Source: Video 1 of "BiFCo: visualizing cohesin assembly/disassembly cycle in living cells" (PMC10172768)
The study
The authors build a fluorescent reporter, BiFCo, for the cohesin complex in living fission yeast (Schizosaccharomyces pombe). Two halves of Venus YFP are fused to the C-terminal ends of the cohesin subunits Psm1 and Rad21 at their native genes. Neither half fluoresces alone; the design is that light is emitted only where the two subunits are bound to each other.

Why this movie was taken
To test the reporter over a long period. The cells carry the temperature-sensitive cdc25-22 mutation; they were arrested in late G2 for 4 h at 36°C, then released at 25°C under the microscope and filmed long enough to cover two consecutive divisions. Single greyscale panel showing the YFP signal, which the authors measured in nuclei. Spinning-disk confocal, maximal projections of 15 slices 0.28 µm apart, one frame every 6 min for a stated 8 h, played at 4 frames/s. The file may repeat frames. No clock or scale bar is visible in the frames checked.

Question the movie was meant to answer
How do the brightness and distribution of the paired-subunit signal behave over time after release from the arrest?

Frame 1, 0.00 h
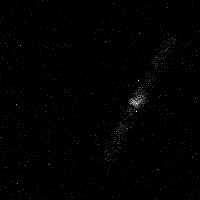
Cohesin is a ring that holds sister chromatids together and helps fold chromosomes. In fission yeast, Psm1 and Psm3 form its long arms, and the kleisin Rad21 bridges their ATPase heads, with its C-terminal end on the Psm1 head. Venus halves on the two C-termini should therefore meet only when Rad21 sits on Psm1. From other work, Mis4–Ssl3 loads cohesin onto DNA, cohesion is established in S phase, and at anaphase separase (Cut1) cleaves Rad21, though in yeasts only a small fraction of it. The test is whether the reporter follows this cycle, since rejoined Venus halves often separate poorly.

This cell is at or just after release from late G2. Without working Cdc25, Cdc2 kept its inhibitory phosphate, so mitosis was blocked while growth continued, which explains the very long, thin cell with one undivided nucleus near its middle. Paired Psm1–Rad21 is concentrated in that nucleus, as expected for replicated, still-cohesed chromosomes. It is uneven, brightest along one side, probably the chromatin-rich or centromere-bearing region, with the dimmer part perhaps the nucleolus. The signal is weak, possibly because Venus assembles or matures poorly at 36°C. The faint cytoplasmic haze, which outlines the cell, is probably mostly autofluorescence.

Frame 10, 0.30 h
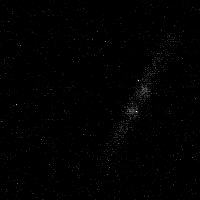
The cell has entered mitosis and is just beginning to segregate its chromosomes, about 18 minutes into filming. Cooling presumably restored Cdc25, which strips the inhibitory phosphate from Cdc2. Paired Psm1–Rad21 first drew into a slightly narrower bar in the still single nucleus, consistent with chromosome condensation. Then, between 0.20 and 0.30 h, it resolved into two masses about a sixth of a cell length apart along the long axis, as expected when a short anaphase spindle starts to stretch fission yeast's largely closed nucleus.

Each mass holds a little under half of the parent's nuclear signal, and together they keep roughly nine tenths of it. Sharing one pool between two nuclei therefore explains nearly all of the fainter look, and no clear loss of pairing has accompanied the first separation. If Cut1 has already cleaved some Rad21, as expected for sisters to part, either the fraction is small, as known in yeasts, or the reporter has not yet responded: Venus halves that stay joined could hold a cleaved Rad21 C-terminal fragment on Psm1. The remaining signal thus does not prove intact rings.

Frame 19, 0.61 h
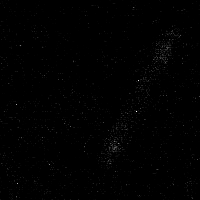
The cell carries out most of anaphase B and loses much of its paired Psm1–Rad21 signal as it does so. The two masses move from close beside the cell middle to well out toward opposite tips, and their separation grows from about a sixth to about three quarters of cell length. The biggest step comes in the first 6 minutes. A spindle lengthening between them probably drives this; in other work, kinesins Cut7 and Klp9 slide its overlapping microtubules apart, and longer cells build longer, faster spindles.

The combined nuclear signal falls by about half between 0.30 and 0.41 h, after the masses had separated, so sharing cannot explain it. It then stays low to 0.61 h. Spreading explains part, since the masses are broadest at 0.41 h, but a wider area around them also shows a loss; the haze falls less. In other work total Rad21-GFP drops only about 9% from prophase to anaphase (PMC5483010), so separation of Rad21 from Psm1, or dissociation of cleaved fragments, may contribute beyond bulk destruction. Leakage is another possibility, because the fission yeast envelope opens briefly at its midregion late in mitosis (PMC11148042). A focus change could add to the fall. The septum itself is not labelled.

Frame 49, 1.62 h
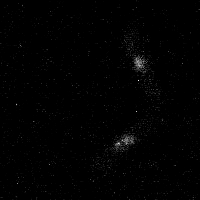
Both daughter nuclei rebuild paired Psm1–Rad21, and the cell then very probably completes cytokinesis. The nuclei spring back from the tips mostly between 0.61 and 0.81 h, then hold near the middle of each half. The quick return fits spindle disassembly, which in other work comes with a sudden movement of the nuclei toward each other (PMC11148042); interphase microtubules then centre them.

The signal climbs steadily from about 0.7 h, and by 1.0–1.1 h the two nuclei together match the parent's level before anaphase. Fission yeast S phase usually overlaps septation, so newly made Rad21 may be pairing and loading. Better Venus maturation at 25°C could contribute. Over the same period the haze thins at mid-cell, as a septum would make it.

The halves stay straight until 1.28 h, then bend by about 30° at 1.32 h and nearly 80° by 1.62 h. This suggests that glucanases (Eng1, Agn1) digest the septum: if the wall gives way on one side first, turgor swings the daughters about the remaining hinge. Both nuclei dim from 1.32 to 1.52 h, then roughly treble in one 6-minute step as the haze brightens too. That dip and jump are probably the moving cells leaving and re-entering focus, so the rise by 1.1 h is the better evidence of recovery.

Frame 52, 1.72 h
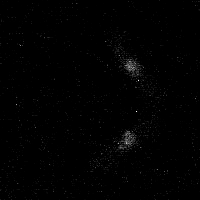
The daughters are still pivoting apart. The one that lies further up swings by roughly another 10 to 15 degrees in 6 minutes while its sister barely moves, so the angle between them closes to about a right angle. Their facing ends stay close together, which supports a hinge of undigested wall at the division site. The bend has grown in steps since 1.28 h, so the wall probably gives way progressively, with turgor rounding out the new ends as it is freed. Uneven grip on the surface could explain why only one daughter moves.

The swinging daughter carries its nucleus along, still near mid-cell, as expected if microtubules hold it centred. Paired Psm1–Rad21 stays nuclear in both cells, at about the 1.62 h level. One nucleus looks slightly more spread and the other rounder, but with so few photons this could be noise or nuclear rotation. The recovery is holding, with no further rise detectable.

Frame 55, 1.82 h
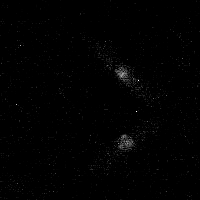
The daughters keep folding apart at about the same pace. The upper one swings by roughly another 10 degrees, and this time its sister also seems to tilt slightly, so the angle between them closes past a right angle to about 70–75 degrees. The facing ends are still near each other, but the faint cytoplasmic haze now leaves a clearer gap between them. Probably more of the wall joining them has been digested and turgor is rounding out the new ends. A remaining wall hinge still fits, though so would full separation with the cells resting close together; this reporter shows no wall.

Both nuclei travel with their cells and stay near mid-cell. Paired Psm1–Rad21 remains nuclear at about the 1.72 h level. The lower nucleus looks rounder, and the upper keeps a brighter core with a dimmer side toward the division site, perhaps the nucleolus, but the difference is within photon noise. Physical separation is thus advancing without a detectable change in cohesin pairing.

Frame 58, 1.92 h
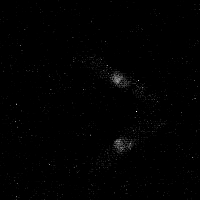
The daughters keep folding together at a steady pace, still mostly through one partner. The upper cell swings by roughly another 10–15 degrees while its sister stays nearly parallel to where it was, closing the angle to about 60 degrees. Their facing ends hold about the same gap as at 1.82 h, so the cells are pivoting rather than drifting apart. This favours some remaining attachment at the division site, though adhesion to the surface could also keep them close.

Paired Psm1–Rad21 remains nuclear at a similar level, with no clear new rise. The upper nucleus again has its brighter part toward the old tip and a dimmer lobe toward the division site; the lower one now looks similar, though it was rounder before. In other work, centromeres clustered at the spindle pole lead in anaphase and the nucleolus trails, so both nuclei may retain that polarity, with cohesin-rich centromeric chromatin facing the old tip. The lower nucleus's change could still be rotation or noise.

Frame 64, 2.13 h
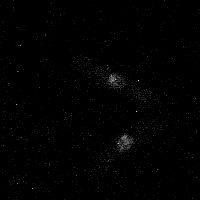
The daughters have nearly stopped pivoting, which suggests that the mechanical phase of separation is ending. After swings of about 10 degrees per 6 minutes, both cells hold almost the same orientation for 12 minutes, still at roughly 60 degrees to each other. Probably turgor has finished rounding out the new ends and little strain is left in any remaining wall hinge, though grip on the surface could also have halted them. The gap between the facing ends persists, so neither attachment nor full separation is proven.

Paired Psm1–Rad21 stays nuclear, with no sustained rise; the upper nucleus looks slightly dimmer at 2.13 h, within the usual flicker. A plateau would fit cells that have largely rebuilt their cohesin pool after S phase, but DNA replication is not visible here. The upper nucleus keeps its brighter side toward the old tip, while the lower is round at both 2.03 and 2.13 h. The shared polarity I suggested at 1.92 h is therefore supported only in the upper cell.

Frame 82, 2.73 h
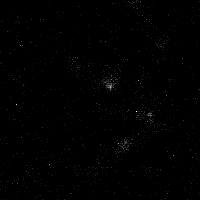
Both daughters remain single-nucleus cells, and within each nucleus paired Psm1–Rad21 now gathers intermittently into a focus at the rim above a dimmer pool. The upper nucleus shows it by 2.23 h and most clearly at 2.53–2.63 h; the lower shows a weaker one from 2.33 to 2.53 h. It probably marks centromeres clustered beneath the spindle pole body, since in other work pericentromeric heterochromatin (Swi6) enriches cohesin there, though no centromere marker confirms it. The focus shifts around the rim, briefly facing the division site in the upper cell at 2.43 h, as expected if microtubules swing the pole body. This weakens my 1.92 h idea of a retained old-tip polarity.

The cells hold their angle, so pivoting has stopped. At 2.73 h both nuclei dim, the upper looks more compact, and faint signal appears near the facing ends and elsewhere. A focus change fits best, as a similar patch came and went at 2.43 h; a second mitosis starting is possible but not shown.

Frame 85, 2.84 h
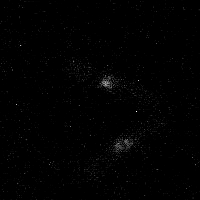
The lower daughter is probably starting its second mitosis. Its paired Psm1–Rad21 now forms two lobes with a dimmer cleft between them, set roughly along the cell's long axis and about a tenth of a cell length apart. An elongating spindle in early anaphase would give this arrangement. About 2.5 h after the first anaphase is also plausible timing, since in other work oversized cdc25-22 daughters run a shortened next cycle. Together the lobes hold as much signal as the single nucleus did at 2.63 h. That does not count against anaphase, because the first two masses also kept almost all of theirs when they had just parted at 0.30 h. I saw no clear condensed bar beforehand, however, and an interphase nucleus with a nucleolus or another cohesin-poor region across its middle could look the same. Steadily growing separation would settle it.

The upper daughter still has one nucleus, brightest toward the old tip. Both nuclei have regained signal and the patch near the facing ends is gone, so the dimming at 2.73 h was transient, probably from focus, and not lasting cohesin loss. The cells have not clearly pivoted further.

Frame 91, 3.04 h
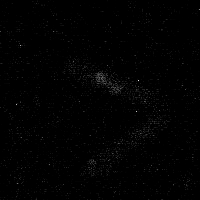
Both daughters are now in their second anaphase, the lower ahead of the upper by roughly 6–12 minutes. In the lower cell the two Psm1–Rad21 masses move apart from about a tenth of cell length to about 0.3 at 2.94 h, then past half. This steady separation, presumably driven by spindle elongation, settles my 2.84 h doubt: those lobes were early anaphase, not a cohesin-poor band in an interphase nucleus. The upper nucleus is single, compact and bright at 2.94 h, then two masses joined by a faint bridge at 3.04 h, probably stretched chromatin or nucleoplasm in the undivided envelope.

The loss of pairing signal comes as the masses move apart, not at the first split. The lower pair kept its signal at 2.84 h but is about two thirds lower by 2.94 h, whereas the upper pair, only just parting at 3.04 h, still holds roughly 85% of its nucleus's earlier level. This repeats the order of the first mitosis. Because the upper stayed bright while its sister faded, bleaching or whole-field focus is unlikely to explain the loss. Rad21 cleavage, cohesin release and spreading into larger, thinner volumes all remain possible. The lower mass nearer the division site is almost lost in cytoplasmic haze by 3.04 h, so its exact position is uncertain.

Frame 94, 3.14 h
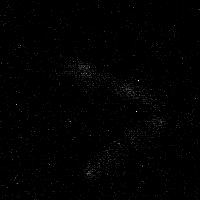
Both daughters are carrying their second anaphase onward, with the lower still ahead. In the upper cell the two Psm1–Rad21 masses separate from about a sixth to about half of cell length in 6 minutes, both moving outward, as a spindle elongating in both directions would drive them. The bridge between them is no longer distinct from cytoplasmic haze. It has probably thinned or broken; in other work, the envelope opens locally at the bridge's midregion late in anaphase (PMC11148042).

In the lower cell, weak patches now lie near both ends, more than 0.8 of cell length apart, consistent with late anaphase B. The one by the division site is the less certain, since a patch there was transient before.

The upper masses become more diffuse and together lose about 40% of their signal in this step, while the haze hardly changes. The drop again comes just after the split, as in its sister 12 minutes earlier and in the first division. It thus tracks each nucleus's own mitosis, though cleavage, release and dilution remain unseparated. No recovery is detectable yet.

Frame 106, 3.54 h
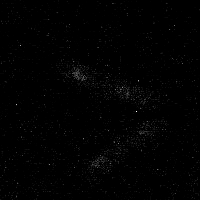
Both daughters have finished anaphase and are bringing their new nuclei back from the tips, again with the lower cell ahead. Its two Psm1–Rad21 masses were widest near 3.14 h and spring back to about half of cell length by 3.34 h. Their steady presence supports the uncertain patch by the division site at 3.14 h as a real nucleus. The upper cell still pushes its masses apart to about 0.7 by 3.24 h, then draws them back to about half. The reversal probably marks spindle disassembly, after which interphase microtubules centre each nucleus in its half; the septum between them is unlabelled, and neither cell has bent.

Paired Psm1–Rad21 is already recovering: the combined nuclear signal rises by about half from its low point at 3.14 h, most clearly in the upper cell's old-tip nucleus. The start, within half an hour of anaphase, matches the first cycle and fits new pairing and loading around septation and S phase. In both cells the nucleus toward the division site tends to look fainter, perhaps from focus or cytoplasmic haze rather than unequal cohesin inheritance.

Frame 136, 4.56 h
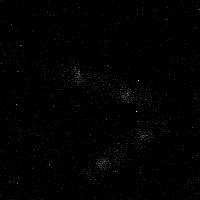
The four new nuclei settle and paired Psm1–Rad21 recovers clearly, then partly fades. By about 3.9 h each nucleus sits near the middle of its own half-cell, roughly half a cell length from its sister, as expected once interphase microtubules centre it.

The combined signal peaks at 3.95–4.05 h, at about two and a half times its anaphase low and close to the total of the two nuclei before this mitosis, so each of the four holds about half as much as its mother. New Rad21 pairing and loading in S phase would explain this. The nuclei toward the old division site become nearer to their sisters, which weakens the idea of unequal cohesin inheritance raised at 3.54 h. By 4.35–4.56 h the total falls by over 40% while the haze also weakens; with no division under way, focus or bleaching fits better than cohesin loss.

The lower cell's haze develops a narrow gap midway between its nuclei, down to about a quarter of the neighbouring level by 4.56 h. The first division showed the same thinning before it bent, so this is probably a septum, and cytokinesis is probably done there; the upper cell shows only a shallow waist. Neither has bent, although more than 1.5 h have passed since anaphase. Septum digestion may be slower this time, or surface grip may hide separation.

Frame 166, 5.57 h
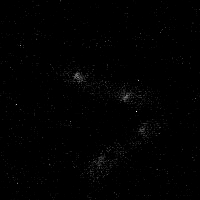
The four nuclei remain in interphase, with paired Psm1–Rad21 nuclear in each and none splitting. By 5.57 h about 2.5 h have passed since the second anaphase, roughly the gap between the first two, yet there is no sign of a third mitosis. This is plausible because fission yeast must reach a critical size to leave G2: the arrest left surplus length that probably shortened the previous cycle, whereas these shorter half-cells probably have to grow first.

The signal dips around 5.06 h in several nuclei, then roughly doubles in the upper cell, with compact bright spots by 5.40–5.57 h; the lower cell's old-tip nucleus stays diffuse. The return argues against bleaching as the main cause of dimming at 4.39–4.56 h, making focus more likely. The spots recall the possible centromere clusters of the previous interphase, but are close to flicker. The lower cell's inner nucleus briefly shifts toward the old division site at 5.06 h, then returns, perhaps through microtubule pushing.

The gap in the lower cell's haze persists and deepens midway between its nuclei, to about a fifth of the neighbouring level or less, which strengthens the reading of a completed septum. The upper cell's waist is shallower, so its cytokinesis is less certain. Neither cell bends clearly, so the halves may be partitioned without having come apart.

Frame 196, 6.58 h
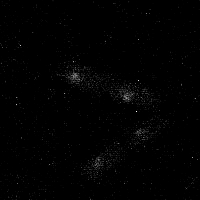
All four nuclei stay in interphase. Each half-cell keeps one undivided nucleus containing paired Psm1–Rad21, with no compact bar or sustained splitting to suggest a third mitosis. About 3.5 h have now passed since the second anaphase, clearly longer than the interval before it. Surplus length probably shortened the earlier cycle, and these smaller cells may have to grow before leaving G2. Only partial Cdc25 function at 25°C, or stress from long imaging, could add to the delay.

Paired signal gains about a third by 5.9 h and then holds a plateau, bringing the four nuclei together back to about what the two held around 2 h. The upper cell's nuclei stay brightest, and the lower cell's old-tip nucleus, diffuse at 5.57 h, becomes more distinct by 6.41 h, while its inner sister flickers without gaining. The haze also rises by about a fifth, so focus or autofluorescence may contribute as well as new loading. Such a rise this late argues against progressive bleaching dominating the reporter.

The haze gap midway along the lower cell persists, as a septum would make it, but without bending physical separation remains unproven.

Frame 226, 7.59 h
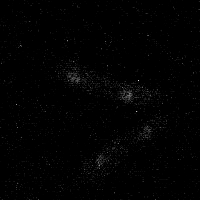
The four nuclei remain in interphase, each a single mass with paired Psm1–Rad21 and no sustained splitting, now about 4.5 h after the second anaphase. The haze shows no clear lengthening of either cell over this hour, so if they are waiting for critical size they are hardly approaching it; slow growth or imaging stress may be holding them in G2, though haze marks the tips too poorly to be sure.

The upper cell's old-tip nucleus, compact until 6.92 h, becomes broader and dimmer and stays so, while its inner sister fades around 7.09–7.26 h and then recovers. This mismatch, without division, suggests focus or nuclear rotation more than Rad21 cleavage. The lower inner nucleus wanders back and forth and comes to lie somewhat nearer the old division site, probably through interphase microtubule pushing.

The haze between the lower half-cells stays thin, at about a seventh to a third of the level on either side, so the septum reading holds there; the upper cell's waist remains shallow. Neither cell bends. Overall, paired cohesin persists in interphase nuclei while the halves of at least the lower cell appear partitioned.

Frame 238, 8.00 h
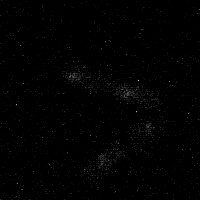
The system ends the recording in interphase. All four nuclei remain undivided about 5 h after the second anaphase, and paired Psm1–Rad21 is still detectable in each, with no compact bar or sustained splitting. Neither cell has visibly lengthened since the second anaphase ended, so waiting for critical size cannot be the whole story unless growth itself has slowed, perhaps from imaging stress.

The combined nuclear signal falls by about a quarter over these last 24 minutes, in all four nuclei, and the upper cell's inner nucleus loses its compact core after 7.66 h. The haze does not fall. Without division, this probably reflects focus or some late bleaching more than Rad21 cleavage, so bleaching cannot be excluded at the end. The lower inner nucleus still wanders by a small amount. The haze gap midway along the lower cell remains, and neither cell convincingly bends.

Over the whole movie, paired signal fell just after chromosomes began to separate in each mitosis and recovered in interphase. After the second mitosis the total returned to its earlier level, but shared among four nuclei, each about half as strong. The reporter therefore follows the cycle, but these images cannot separate cleavage, release and dilution.

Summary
Cohesin's kleisin, Rad21, closes the ring by bridging Psm3 and Psm1, so the Venus halves should pair only where Rad21 meets Psm1. In other work, cohesin is loaded onto chromatin, holds sisters together from S phase, and is partly cleaved at anaphase. Here, one very long G2 cell begins with paired signal in a single nucleus (0.00 h). It splits at 0.30 h with little loss, presumably after Cdc25 recovers and activates Cdc2; then, as the masses move apart, the combined signal falls by about half (0.41 h). The nuclei recentre by about 0.8 h and regain the parent's total by 1.0–1.1 h. From 1.32 h the daughters fold apart, indicating separation, until about 2.1 h. The lower daughter enters its second anaphase by 2.84 h and the upper by 3.04 h, and each again loses signal just after splitting. Four nuclei recentre by about 3.9 h and recover. A lasting mid-cell gap suggests a septum in the lower cell from about 4.2 h. No nucleus divides again by 8.00 h.

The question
The movie answers partly. Paired Psm1–Rad21 is nuclear in interphase, falls just after nuclei begin to divide (0.30–0.41 h; 2.84–2.94 h in the lower cell, 3.04–3.14 h in the upper) and recovers within about 45–60 minutes (by 1.1 h; by 3.95–4.05 h). At 2.94 h the upper nucleus stays bright while its dividing sister has faded, so the loss follows each nucleus's own mitosis. The sharp brightening at 1.62 h is probably refocusing, since the haze rose too. After the second division the total, at 5.9–6.6 h, matches that around 2 h, but in four nuclei instead of two. The study's companion movies support a mitotic origin: total Rad21–YFP stays clearly nuclear while the paired signal roughly halves and returns, and cells with impaired APC/C keep bright signal. This is one noisy lineage without DNA, spindle or septum markers. Cleavage, release and spreading cannot be separated, nor does persistent signal prove intact rings.

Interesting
1. *Unequal interphases.* The second anaphase follows the first by about 2.5 h, but no third follows in about 5 h, and the cells do not visibly lengthen in that time. Surplus length from the arrest may have shortened the earlier cycle; a growth slowdown or imaging stress may prolong the later one. The timing is clear; the cause is uncertain. Measure cell length with a membrane marker in many lineages, varying arrest length and illumination.

2. *A wandering rim focus.* Paired signal intermittently forms a focus at the nuclear rim (2.23–2.63 h), possibly cohesin at centromeres clustered beneath the spindle pole body. Similar bright dots appear in nuclei of the companion movies. Confidence is low to moderate, given noise. Image with Mis6 or Sad1 markers, and test whether the focus weakens without Swi6.

3. *Loss lags the split.* In both mitoses the masses first part with nearly all their signal, then lose about 40–65% within the next 6 minutes. Fragments held together by Venus, delayed release of Rad21, or dilution and leakage from the nucleus could explain this. The order recurs in three nuclei; the cause is unknown. Film every 30 seconds with spindle and nucleoplasm markers, and compare non-cleavable Rad21.

